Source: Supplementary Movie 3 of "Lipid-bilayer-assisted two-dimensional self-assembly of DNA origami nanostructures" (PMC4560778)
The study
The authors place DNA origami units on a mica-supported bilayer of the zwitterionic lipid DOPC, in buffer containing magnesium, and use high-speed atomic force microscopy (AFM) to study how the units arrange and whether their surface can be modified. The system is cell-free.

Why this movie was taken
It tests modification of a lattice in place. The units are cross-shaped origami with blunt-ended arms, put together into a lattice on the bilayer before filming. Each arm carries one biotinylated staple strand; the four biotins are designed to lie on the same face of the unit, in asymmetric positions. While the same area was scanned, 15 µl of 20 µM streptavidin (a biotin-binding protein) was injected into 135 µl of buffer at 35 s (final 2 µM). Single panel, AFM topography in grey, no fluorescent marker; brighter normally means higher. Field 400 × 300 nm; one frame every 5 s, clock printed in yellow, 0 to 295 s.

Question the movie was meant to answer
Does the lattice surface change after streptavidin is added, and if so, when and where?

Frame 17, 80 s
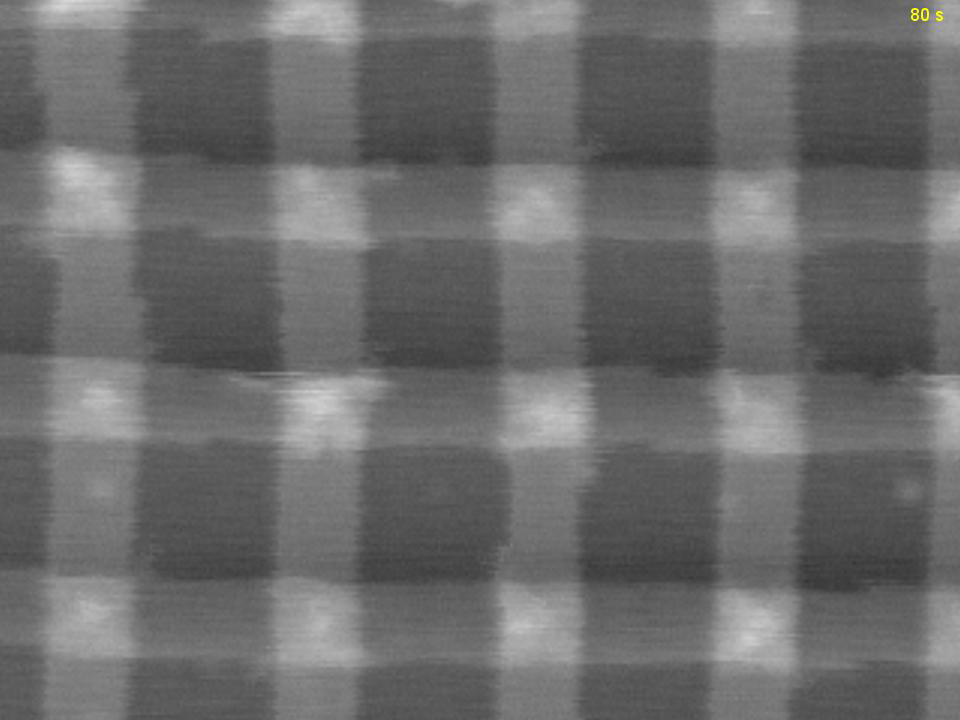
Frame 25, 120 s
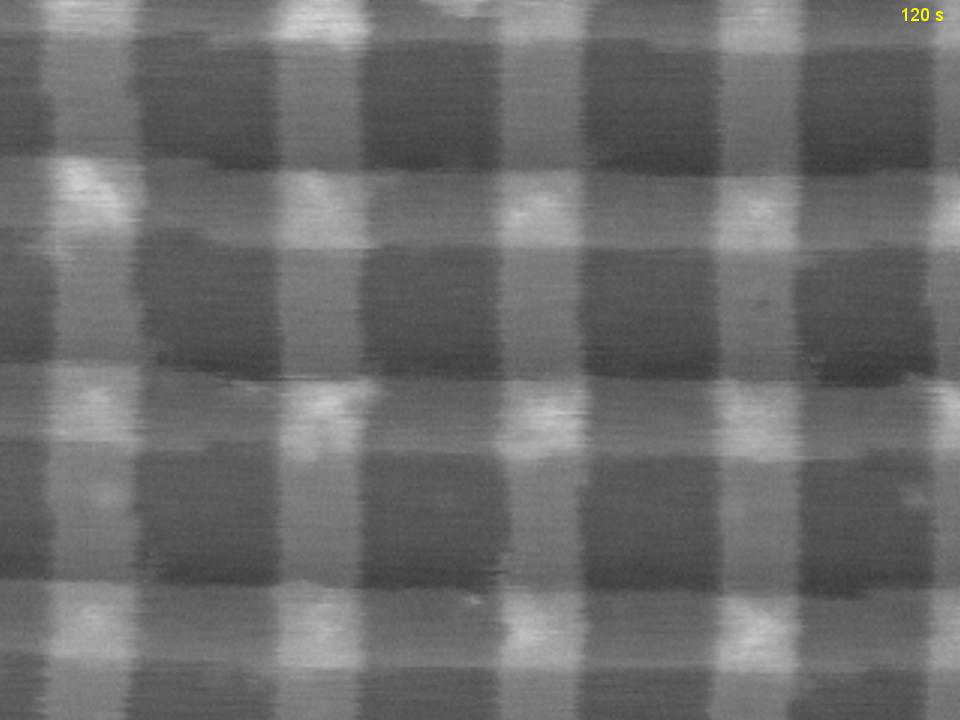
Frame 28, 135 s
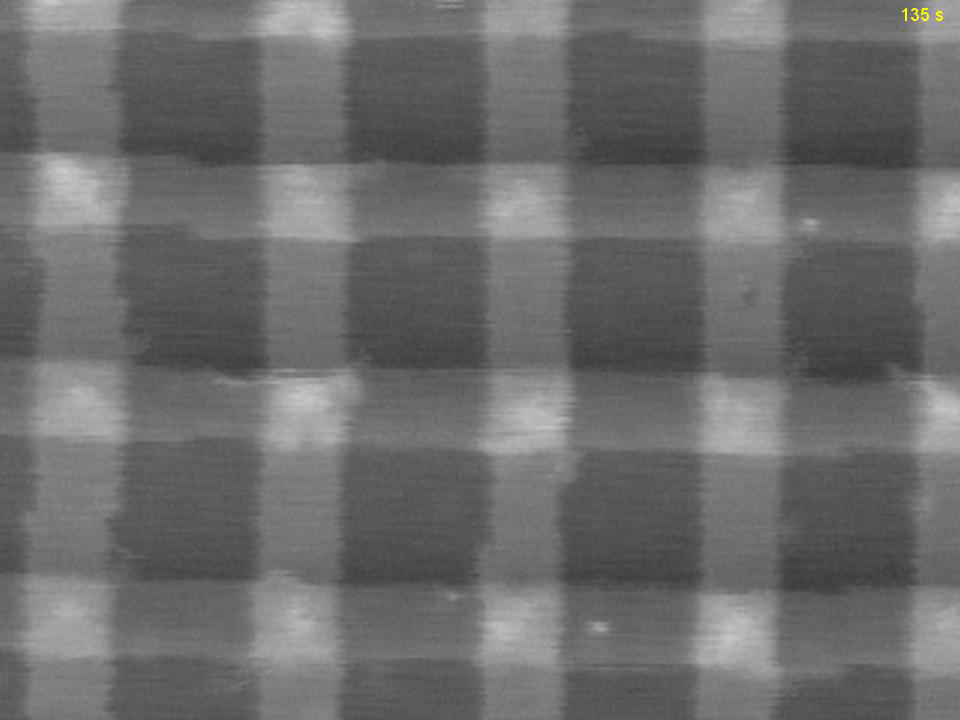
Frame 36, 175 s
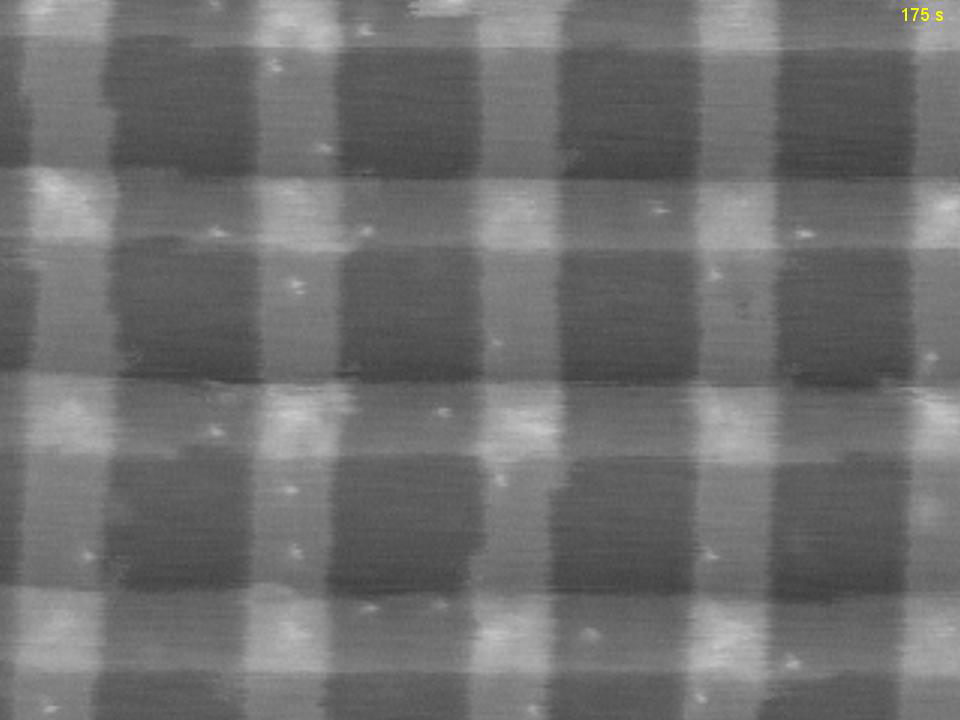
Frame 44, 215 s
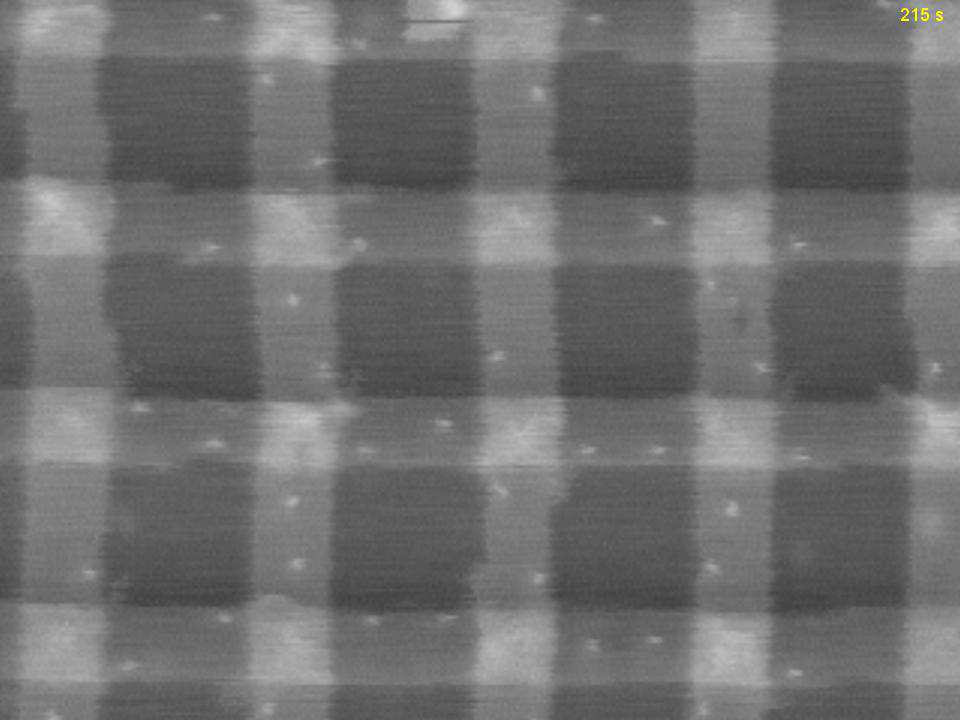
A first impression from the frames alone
The sheet slides as one piece, mainly along the fast-scan direction. The bump under the leftmost arm column ends up in the neighbouring window, about 20-25 nm from its original place relative to the DNA, mostly between 125 and 150 s. Its distance from the junction row along the slow axis changes little, while the slow-axis drift is shared by bumps and DNA, as scanner drift would be. Slip confined to the fast-scan axis (judged from the streak direction) suggests that lateral tip force pushes an intact sheet over fluid lipid. The lattice moves in a burst instead of a steady creep, which suggests a release from local pinning.

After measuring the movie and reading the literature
A DNA sheet slips sideways under the microscope
In one event in one movie, an intact DNA-origami lattice on a fluid lipid film slid about 15 nm within half a minute past two small bumps beneath it, moving in two directions rather than only along the scan line, and what drove it is not known.

The finding says a DNA lattice slides as one piece, mainly along the fast-scan axis, and suggests the tip pushes it. The slide is there, in one event. Confinement to the scan line fails during the event, and the tip cannot be tested: there is no rotated scan, changed force or gel-phase control. Nor is it proven that the bumps are fixed to mica.

I tracked the lattice and the faint bumps separately. Two of three tracked bumps, about 337 nm apart, keep their spacing to within a few nanometres. The right-hand one stays within 1.8 nm of a smooth drift line through the event, whereas the lattice departs from its own earlier course by up to 13.5 nm along the scan lines and 8.9 nm across them. Relative slip is 1.4 nm at 125 s and about 16 nm at 150 s, then creeps to 22-25 nm. Scanner drift would carry bumps and DNA together. A hole in the DNA, the only lattice mark visible before and after, stays within 0.7 nm along the scan line and 2.5 nm across it. Left and right halves of the field move alike within 2.2 nm, so what is in view moves as one piece.

The across-line motion, 8-9 nm, mostly returns in the next half minute. Comparing only start and end hides it. It argues against a simple push along the scan line. Favouring some tip contribution, the sheet afterwards stays still along the scan line while the bumps drift.

Other measurements also count against a tidy story. The third bump disappears and a similar one appears 20-23 nm beyond the others' shift, between frames 26 and 27: a hop, or two objects. The left bump is noisy as it crosses an arm edge. The sheet crept 2.0-2.4 nm before the burst, so it was not strictly pinned. Streptavidin binding rises at about the same time, a single coincidence.

None of four other movies has usable bumps. In Movie 1 one lattice patch slides about 90 nm relative to another, but during fusion and without a substrate mark.

The paper prints frames at 120 and 150 s, and a marked frame at 270 s, but discusses binding only. It already reports mobile units and fusing lattices. What is left is one measured slip of an assembled sheet: expected behaviour, its cause open, useful mainly as a caution that the lattice is not locked to its support.

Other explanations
(a) Lateral tip force: about 0.25 as a contributor. For: net end slip is nearly pure x; over 175-240 s the lattice is still in scan-frame x (-0.001 nm/s) while bumps drift at about 0.05 nm/s. Against: 8-9 nm of slow-axis motion during the burst and its return; only 2.0-2.4 nm of slip in 125 s of similar scanning before. Neither excludes the tip. (b) Streptavidin arrival or mixing: about 0.15. For: the spot detector rises from 4 at frame 26 to 12 at frame 29 and 35 at frame 39, over a false baseline of 1-7. Against: one coincidence, about 90 s after injection, and no slip at the 40 s disturbance. (c) Both bumps or lipid move and the DNA is fixed to mica: about 0.12. For: D/E relocates; bump fixation is untested. Against: A and C, 337 nm apart, would have to continue the previous shared drift while the lattice alone changes course. (d) Scanner drift or frame shear as the whole cause: about 0.02; it moves bumps and DNA at the same height together. (e) Registration error: about 0.01; the crossing is visible by eye.

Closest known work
Nearest: PMC4560778 (source, opened). Same: mobile units and fusing lattices on DOPC. New here: only a measured slip of an assembled sheet against marks beneath it, in one event.
PMC9268156 (opened by keyword passages): review; diffusion and rearrangement of origami lattices on lipid, lower mobility on the So phase. No sheet slip in passages read.
PMC7496922 (opened by keyword passages): HS-AFM tip effects on streptavidin bound to origami; lateral forces suggested. Ligand loss, not sheet translation.
PMC3045926 (not opened, abstract only): AFM-pushed nanoparticle paths depend on the scan path; a lead for the tip rival.

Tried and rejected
The first tracker lost bump A after frame 28 through a contaminated template; replaced by strip-local registration with row and column profiles removed. Bump B was too faint. Movie 4 frame chain breaks at injection (NCC 0.07). Patches with NCC 0.52-0.53 in Movies 1 and 2 are not relied on. My first wording that bump controls stay within 1-2 nm on both axes and that the sheet was pinned was too strong: the hole changes 2.5 nm in y, and 2.0-2.4 nm of creep precedes the burst. Six searches found no closer paper among those seen; this covers open papers by title and abstract only.

